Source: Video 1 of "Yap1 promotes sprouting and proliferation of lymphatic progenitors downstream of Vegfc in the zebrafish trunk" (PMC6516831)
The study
The authors use zebrafish mutants, cell transplantation and live imaging of fluorescent reporters to test whether the Hippo pathway effector Yap1 has a role in forming the trunk lymphatic vessels, and how it relates to the growth factor Vegfc.

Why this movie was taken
It is part of the first description of Yap1 reporter activity in the trunk vessels. The living embryo is Tg(fli1:Gal4db-TEAD2ΔN-2A-mC);(UAS:GFP), with no mutation or treatment mentioned, immobilised and mounted on its side, filmed by confocal microscopy. Green is EGFP, made when endogenous Yap1 binds the TEAD2-Gal4 fusion in endothelial cells; EGFP is stable, so it can outlast the activity that switched it on. Red is probably the mCherry made with the fusion from the endothelial fli1 promoter; the caption does not say. Single panel; labels mark the dorsal aorta (DA) and posterior cardinal vein (PCV). The caption gives 30 hours post fertilisation to 2 days; the printed clock runs from 0 to about 30.5 h. Scale bar 30 µm.

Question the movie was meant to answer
In which trunk vessels is the reporter signal seen, and does it change as the vessels develop?

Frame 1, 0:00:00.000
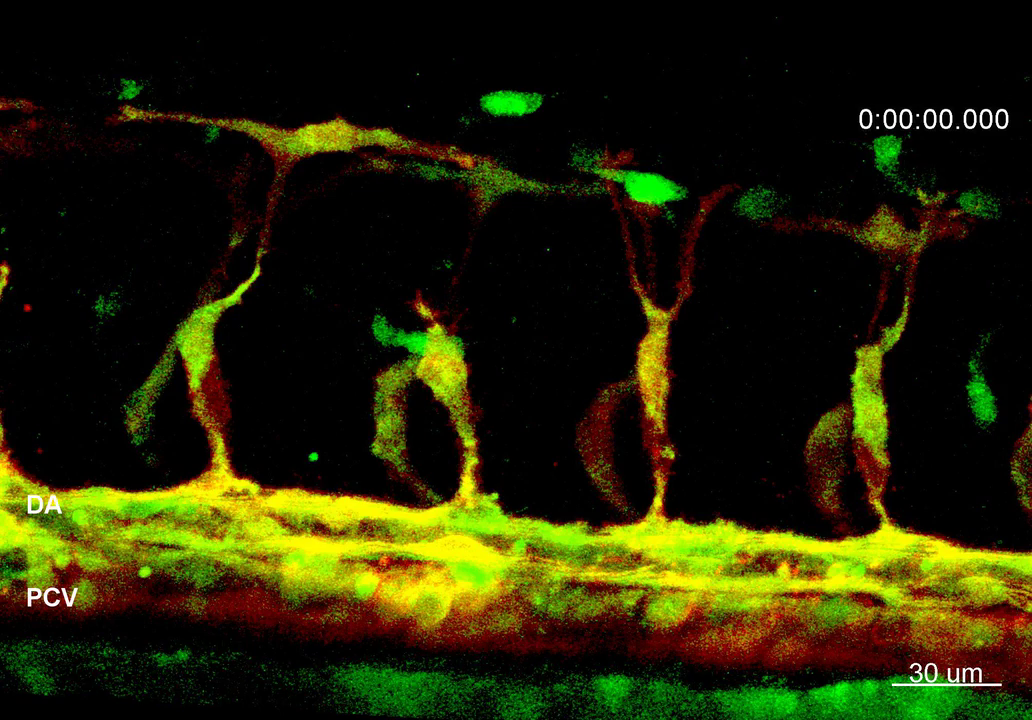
The trunk circulation is being assembled. The dorsal aorta (DA) has sent primary intersegmental sprouts up between the somites, and their leading cells have formed T-shaped branches that are starting to join into the dorsal longitudinal anastomotic vessel; thin connections and gaps show that this is unfinished. In zebrafish generally, Vegfc acting through Flt4 later drives a second wave of sprouts from the posterior cardinal vein (PCV). Some connect to intersegmental vessels and turn them into veins, while others supply lymphatic precursors at the horizontal myoseptum. I see no clear venous sprout yet.

The reporter asks where nuclear Yap1 binds the TEAD2-Gal4 fusion. The aorta and most primary sprouts already contain EGFP, so their cells have had Yap1 activity, now or in recent hours. The PCV wall shows mainly the presumed mCherry with little EGFP, although its mCherry is also dimmer, so lower fusion expression could contribute. Neighbouring cells within one sprout differ: an EGFP-rich cell adjoins one with mostly mCherry, suggesting cell-to-cell variation in Yap1 activity or in UAS expression. The fainter curved vessels beside the sprouts are probably intersegmental vessels on the other flank. The isolated EGFP cells with little mCherry, outside the vessels, cannot be identified here and may not be endothelial.

The test is whether EGFP rises in the vein and its sprouts.

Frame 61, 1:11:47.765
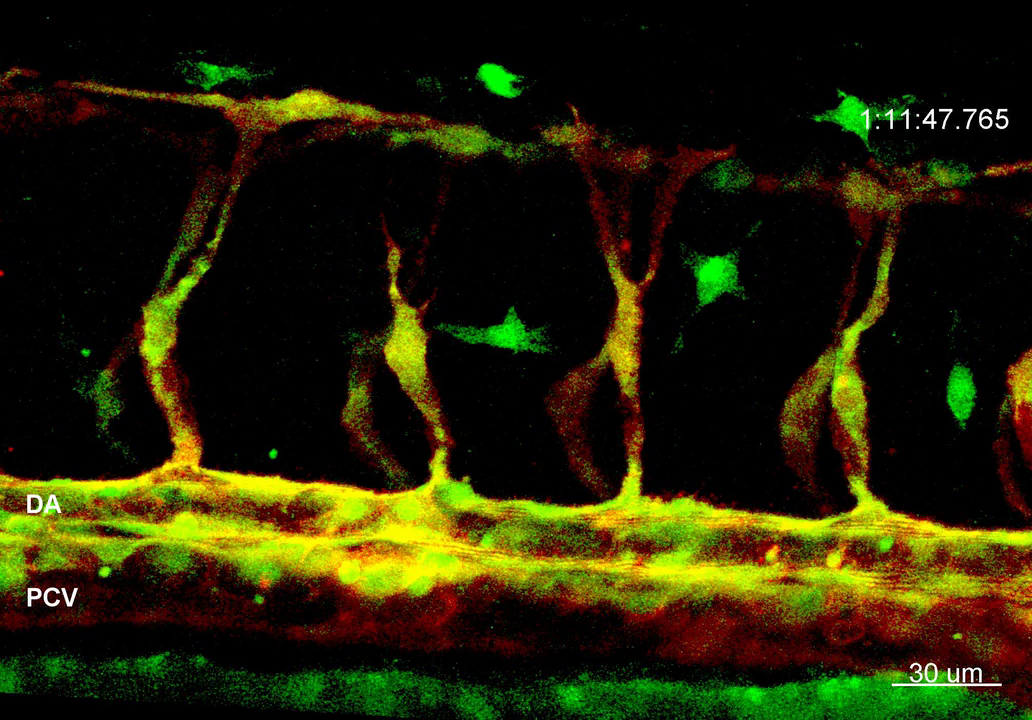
The primary sprouts are still building the anastomotic vessel, while the vein stays outside the strong reporter pattern. In the second sprout from the left, the EGFP-positive cell pushes a thin process dorsally, from a short stub to roughly three times that reach, beside an older thin mCherry strand. A cell in the dorsal roof also lengthens its process toward the neighbouring segment. This is probably filopodia-led, actin-driven exploration toward new contacts.

EGFP persists in the aorta and sprouts, but its stability means this cannot separate continuing from past Yap1 activity. The PCV wall remains mCherry-dominated, with no clear venous sprout; 72 minutes may also be too short for newly made EGFP to mature and accumulate.

The isolated EGFP cells now reveal themselves as motile: one crosses ventrally from the roof and spreads into a star shape, another leaves the second sprout. They behave like migrating pigment-lineage cells or leukocytes, so their signal should not be counted as vessel Yap1 activity.

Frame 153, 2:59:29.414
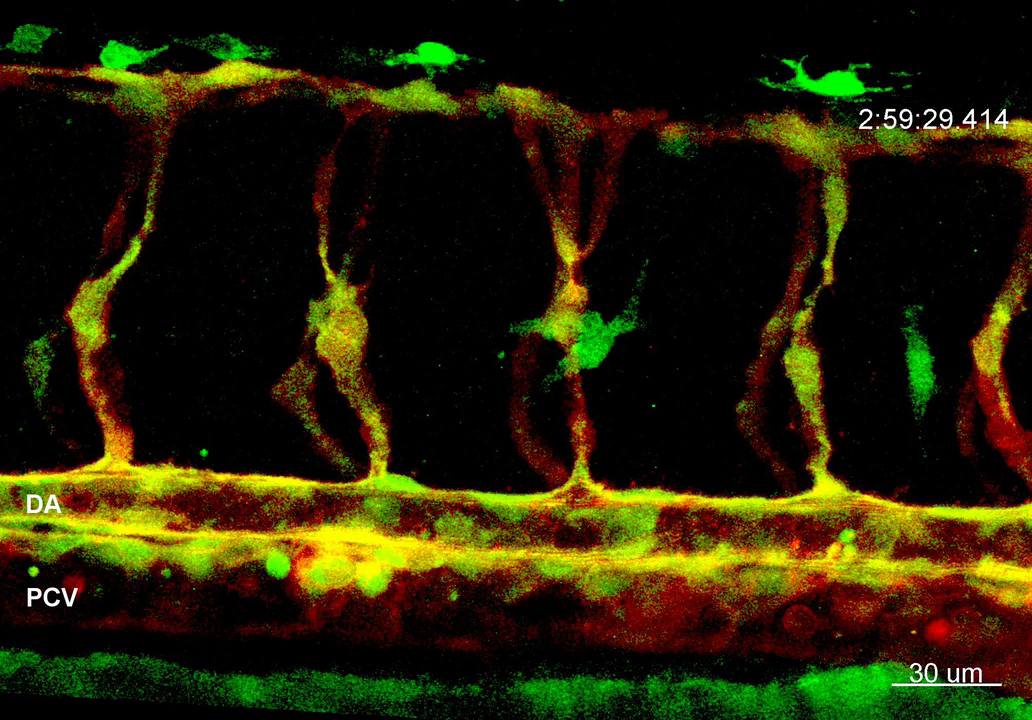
An endothelial cell in the second primary sprout divides while the sprout extends. The cell rounds up, and two bright lobes appear at about 1:47. By 2:05 an EGFP- and mCherry-rich boundary lies between the probable daughters, which then spread again. Their EGFP is largely inherited, and the brief brightening fits rounding rather than a burst of Yap1 activity. The thin process above now reaches the dorsal roof, so this segment appears joined to the more continuous anastomotic vessel, although nothing here shows flow.

Under the aorta, rounded EGFP-positive cells bulge ventrally, and one at the cluster's edge looks more separate by 2:59. In zebrafish generally, blood stem cells emerge from the aortic floor from about this stage, so endothelial-to-haematopoietic transition is a likely reading. The cluster also lies over the vein's roof, and part of it is mCherry-rich, so some of its cells could be venous endothelium; its EGFP cannot yet be assigned to either vessel. The rest of the PCV wall remains mCherry-dominated, with no clear venous sprout.

Two motile EGFP cells converge on the third sprout from opposite sides without visibly joining it.

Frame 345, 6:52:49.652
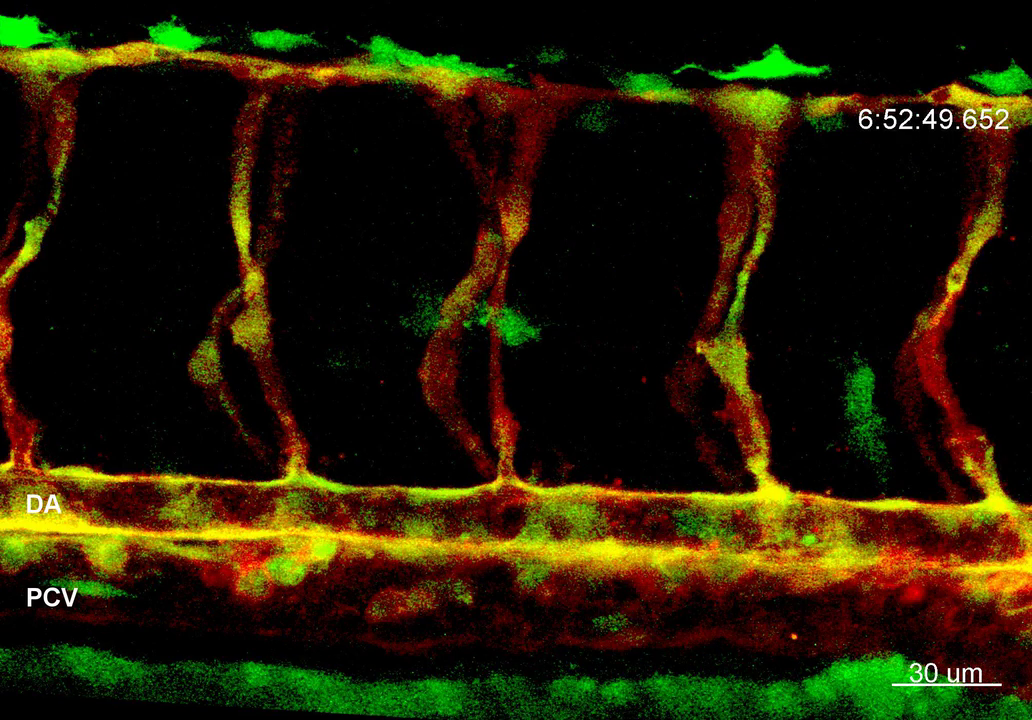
The primary sprouts mature from thin cell chains into thicker, more continuous vessels, largely by rearranging cells they already have. In the second segment, the EGFP-rich cells grouped at mid-height stretch out along the sprout. One long cell body now fills the formerly threadlike upper part, while the base becomes mCherry-dominated. The first segment's EGFP-rich cell also shifts dorsally, so the basal change probably reflects redistribution more than Yap1 shutdown. In the fourth, a slender upper cell extends down alongside its lower neighbour. Such overlap and elongation normally builds multicellular tubes, though a lumen is not resolved here.

The aorta's EGFP fades slowly relative to its mCherry, by roughly 15% over this interval, so its cells are probably not replacing the reporter as fast as they lose or dilute it.

Beneath the aorta, the cell at the edge of the rounded cluster vanishes between 3:17 and 3:35 and the cluster thins out. This fits haematopoietic cells leaving it, but departure or death cannot be followed. A flat EGFP-positive cell lies over the vein from about 3:35; it has no mCherry above its surroundings, so it is probably another motile, non-endothelial cell rather than venous endothelium gaining reporter signal. A rounded cell with an mCherry rim and weak EGFP, visible by 6:52, could be venous or blood-lineage. I still see no clear venous sprout.

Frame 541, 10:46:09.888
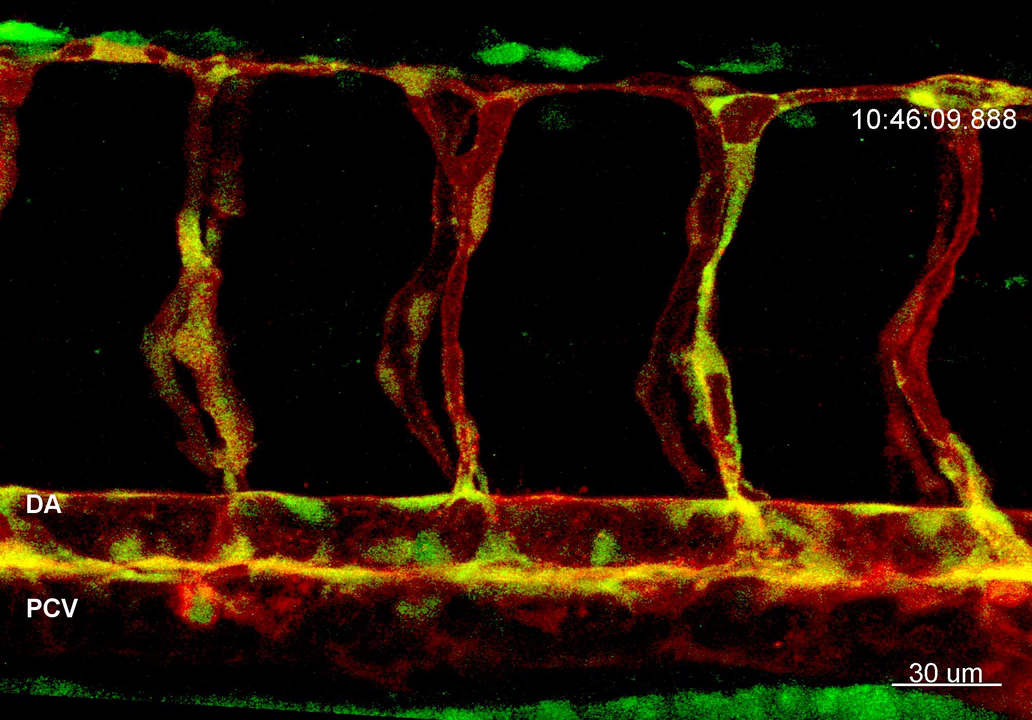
The venous wave has probably reached the segments, at slightly different stages. At the third base, an EGFP-positive process emerges just above the aorta at about 8:40 and by 10:46 climbs beside the segment, above an EGFP-rich arch on the aorta–vein boundary. At the second, a band beneath the base sharpens from about 8:40, and by 10:46 it runs, mCherry-rich, to the vein's roof. An EGFP-rich bridge has lain at the fifth base since at least 8:22. These are where Vegfc/Flt4-dependent sprouts would connect. The third's process suggests that a venous sprout can carry the reporter, but aortic signal overlaps these strands in projection, so Yap1 activity in venous cells is not yet proven.

The primary vessels are opening into tubes: dimmer cores now lie between brighter walls in the fourth and fifth segments and the dorsal roof. In the fourth, the core opens just above the base at about 10:10. EGFP returns to the second segment's lower half as its cells extend ventrally, supporting redistribution, while the upper fifth segment becomes mCherry-dominated through cell movement or reporter dilution. The aorta's EGFP also falls by about a quarter relative to mCherry.

A pair of rounded EGFP cells beneath the aorta stands apart by 8:40 and is gone by 9:52, which fits haematopoietic release.

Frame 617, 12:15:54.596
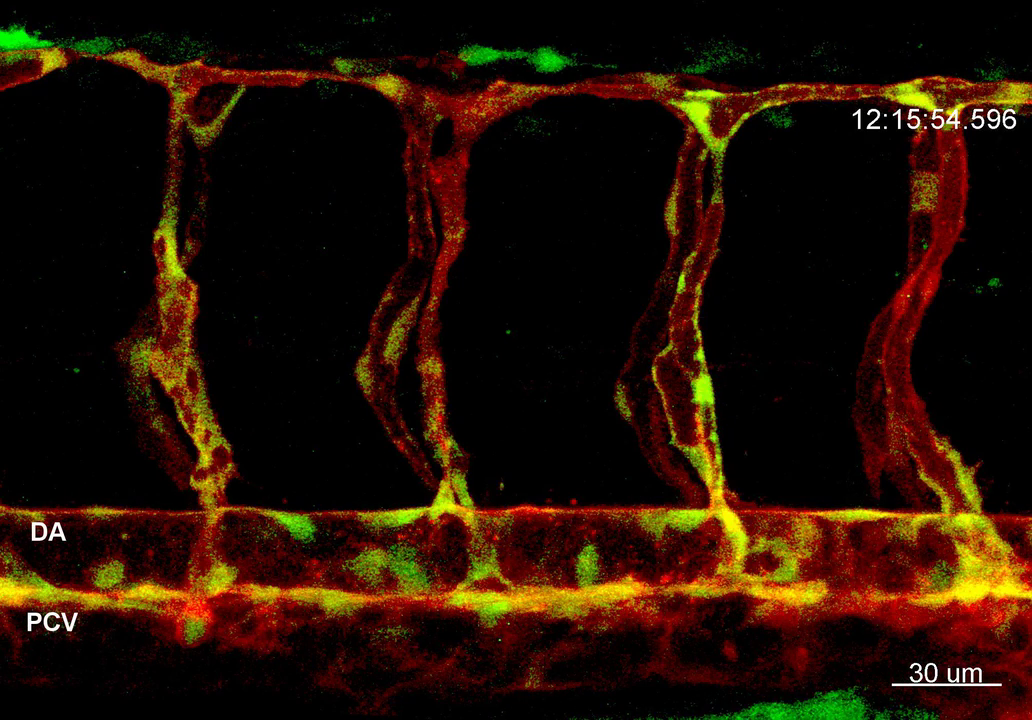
An EGFP-rich cell now appears to enter the third segment from below, the clearest sign yet of a venous sprout. The process beside the base thickens from 11:22, and a strand joins it across the aorta to a foot on the vein's roof by 12:15. Reporter-positive cytoplasm along this path makes past or current Yap1 activity in a venous-derived cell more plausible, although its origin was not tracked. At the fourth base the bright EGFP strand lengthens the other way, ventrally from the base over most of the aorta, so a segment cell may be meeting the sprout there. The second segment's strand persists beside a stationary EGFP-positive spot surrounded by mCherry in the vein's roof. That spot was part of the earlier rounded cluster, so not all of that cluster was departing blood cells.

The primary segments are inflating into tubes. The fourth's basal core extends into a chain of compartments, squeezing its EGFP-rich cytoplasm into thin walls. The second looks solid until 11:57, then by 12:15 contains several separate dim pockets. In zebrafish generally, most primary segments are not perfused until a venous sprout connects [PMC6737902], which would fit this timing; fusing vacuoles could also produce such pockets. The change in EGFP pattern here reflects cell shape, not new Yap1 activity.

Growth continues: at the top of the third segment, where it joins the roof, a cell appears as two bright lobes at 11:40 and then flattens, which fits division.

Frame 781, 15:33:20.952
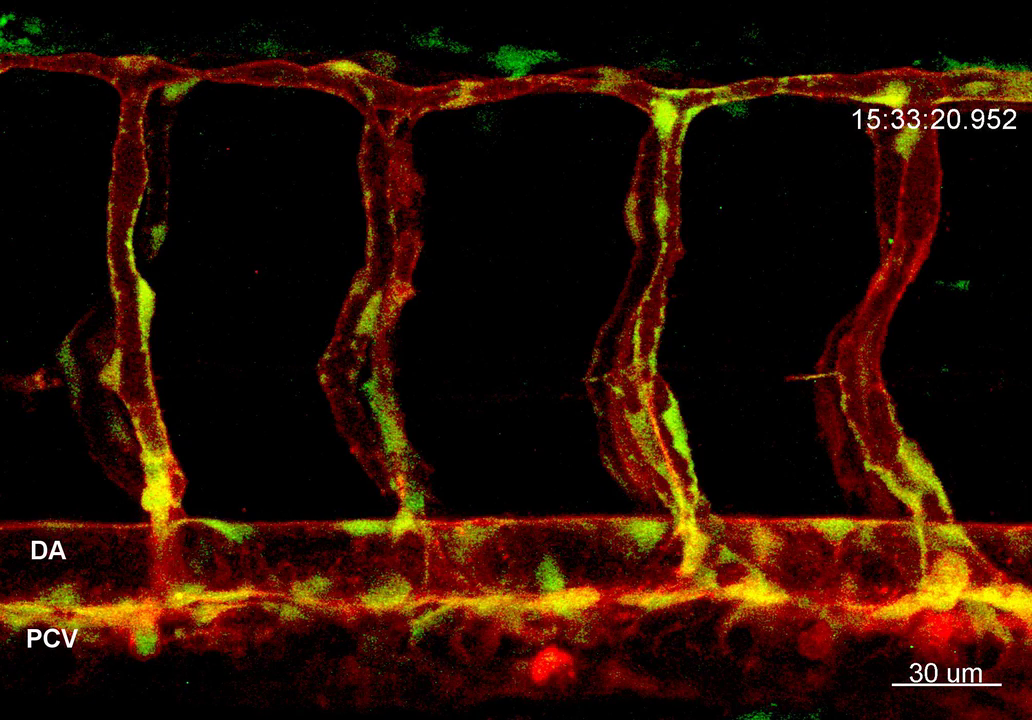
Lymphatic precursors may now be starting to emerge: at the horizontal myoseptum, a thin sideways process projects from the fourth segment by 14:57 and another from the fifth by 15:15. In zebrafish generally, venous-derived cells leave intersegmental vessels here and become parachordal lymphangioblasts. These are only processes, mostly mCherry-positive with some EGFP, so neither lineage nor departure is shown. Ragged mCherry fragments appear on either side of the second segment (14:39–14:57, then 15:15–15:33), changing place within one or two time points, which fits a motile leukocyte better than a settled precursor.

Below, the venous wave probably feeds cells upward. In the third segment, the EGFP-rich cell from the base extends to about 40 µm above the aorta by 14:03, while its strand thins to a thread still rooted on the vein's roof. The second segment's strand is EGFP-rich at 13:09–13:45; its EGFP then fades while a rounded EGFP-positive body gathers just above the aorta from 14:21, and mCherry persists across it. This suggests a cell climbing from the strand, though one descending from the segment would look similar.

The second segment's pockets have merged through its lower half by about 12:51 and its whole height by about 13:27, leaving cell bodies bulging from thin walls. Most of the PCV wall remains EGFP-poor.

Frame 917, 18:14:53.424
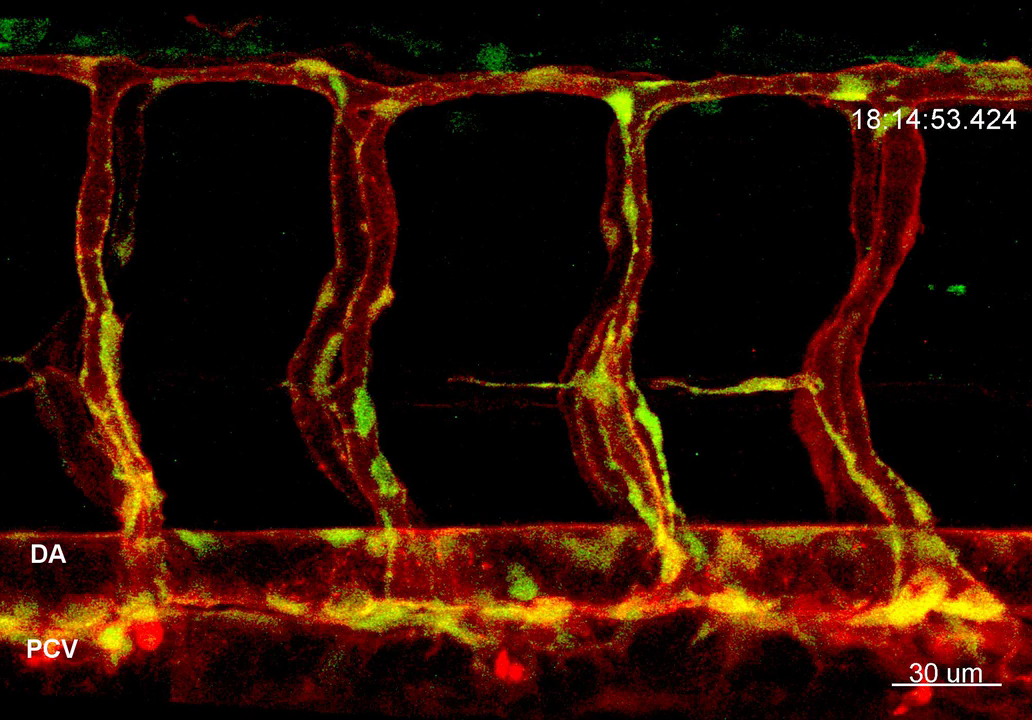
Probable lymphatic precursors now move out along the horizontal myoseptum, strengthening the earlier suggestion. The fifth segment's process lengthens from about 12 to 40 µm, and by 18:14 an EGFP-rich cell body fills it, joined to the vessel by a narrow neck. The fourth segment's process extends about 30 µm, but its EGFP-rich body still sits at the vessel. This looks like a guided cell that probes first and then pulls its body along. In zebrafish generally, Vegfc/Flt4 drives this exit and Cxcl12 from the myoseptum guides it.

In the second segment, an EGFP-positive cell spreads upward and sends a process sideways at the same level, while the mCherry-rich connection below persists. An EGFP-lined strand also leads up the fifth segment to its exit point, consistent with venous supply, although origin was not tracked. Past or current Yap1 activity in these emerging cells is now more plausible, though EGFP could be inherited.

The EGFP-rich cell that rose into the third segment multiplies there, above its thin stalk to the vein. It stretches around round dim compartments at 16:27–17:03, probably part of the opening lumen, compacts at 17:21 and forms two bodies by 17:38, which fits division. From 17:38 short processes also flicker at this segment's myoseptum level.

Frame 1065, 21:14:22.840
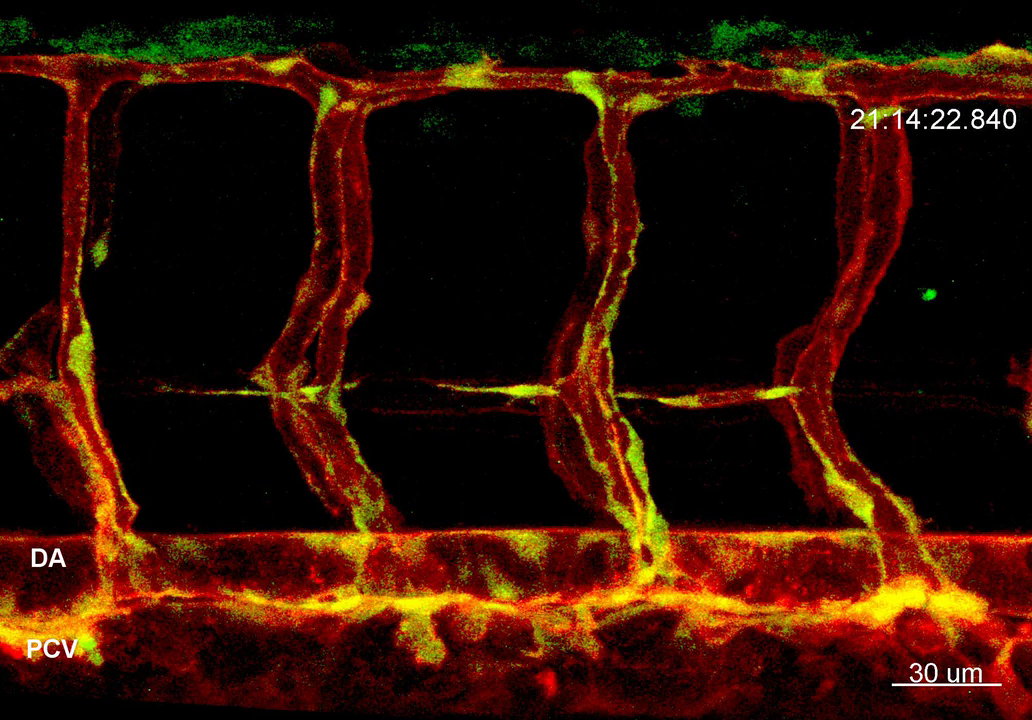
Lymphatic precursor emergence now recurs along the trunk, with probable parachordal cells leaving three neighbouring segments. In the third segment, the short flickering processes give way by 19:08 to a sharp EGFP-rich strand, which reaches about 30 µm by 21:14 while its body still straddles the vessel. The upper of the recent daughter cells lies against it and is a possible source, but the other flank's vessel overlaps here, so its origin is unresolved. The fourth segment's cell is a step ahead: its body stays at the vessel as the process thins, then lies outside it by 21:14, supporting the probe-first, body-follows reading.

The fifth segment's cell has reached the fourth segment in projection. An EGFP-poor, mCherry-outlined compartment opens inside its strand by about 19:26 and lengthens, pushing EGFP-rich cytoplasm to either side. This could be a vacuole or an early lumen pocket, and I see no rounding that would suggest division.

All three emerging groups carry EGFP, so past or ongoing Yap1 activity looks like a shared feature. At the vein's roof, EGFP-positive cytoplasm thickens and spreads downward by 18:32; a cell there rounds at 20:20 and is elongated and joined to the roof by 21:14. It may be a venous wall cell, though a blood-lineage cell remains possible.

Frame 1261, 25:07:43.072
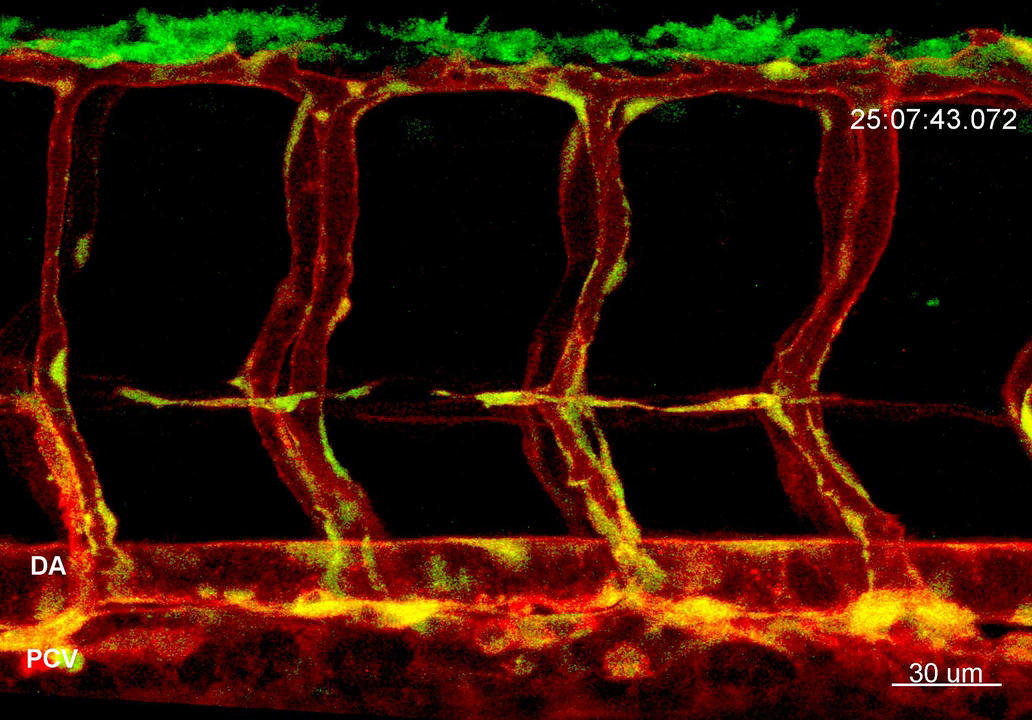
The lymphatic precursors are now consolidating along the horizontal myoseptum rather than advancing fast. The fifth segment's strand forms a nearly continuous EGFP-positive bridge to the fourth, and the fourth segment's strand even pulls back by about 5 µm. The third segment's cell gains only a few micrometres, ending in a thicker tip, while its body still straddles the vessel and an EGFP-positive fragment lies on the opposite side. These cells probably wait for guidance cues or partners.

The intersegmental vessels still add cells. In the second, an EGFP-rich cell rounds at 21:50, then separates into an upper body and a strand extending ventrally by 23:02. In the fifth, the cell on the strand leading up to the exit point becomes two bright lobes at 21:50, then flattens. Both fit division, so the brightening need not mean more Yap1 activity.

At the vein, the earlier EGFP-positive lobe draws back into the roof by 21:50, as an attached wall cell would. Another mCherry-rich cell with some EGFP appears in the vein at about 23:02, rounds fully at 24:13, becomes two lobes at 24:31 and two flattened bodies by 25:07. This is probably a division; the daughters' spreading favours venous endothelium, although an adherent blood-lineage cell is possible. The brightening EGFP signal above the dorsal vessel lacks mCherry and is probably non-vascular.

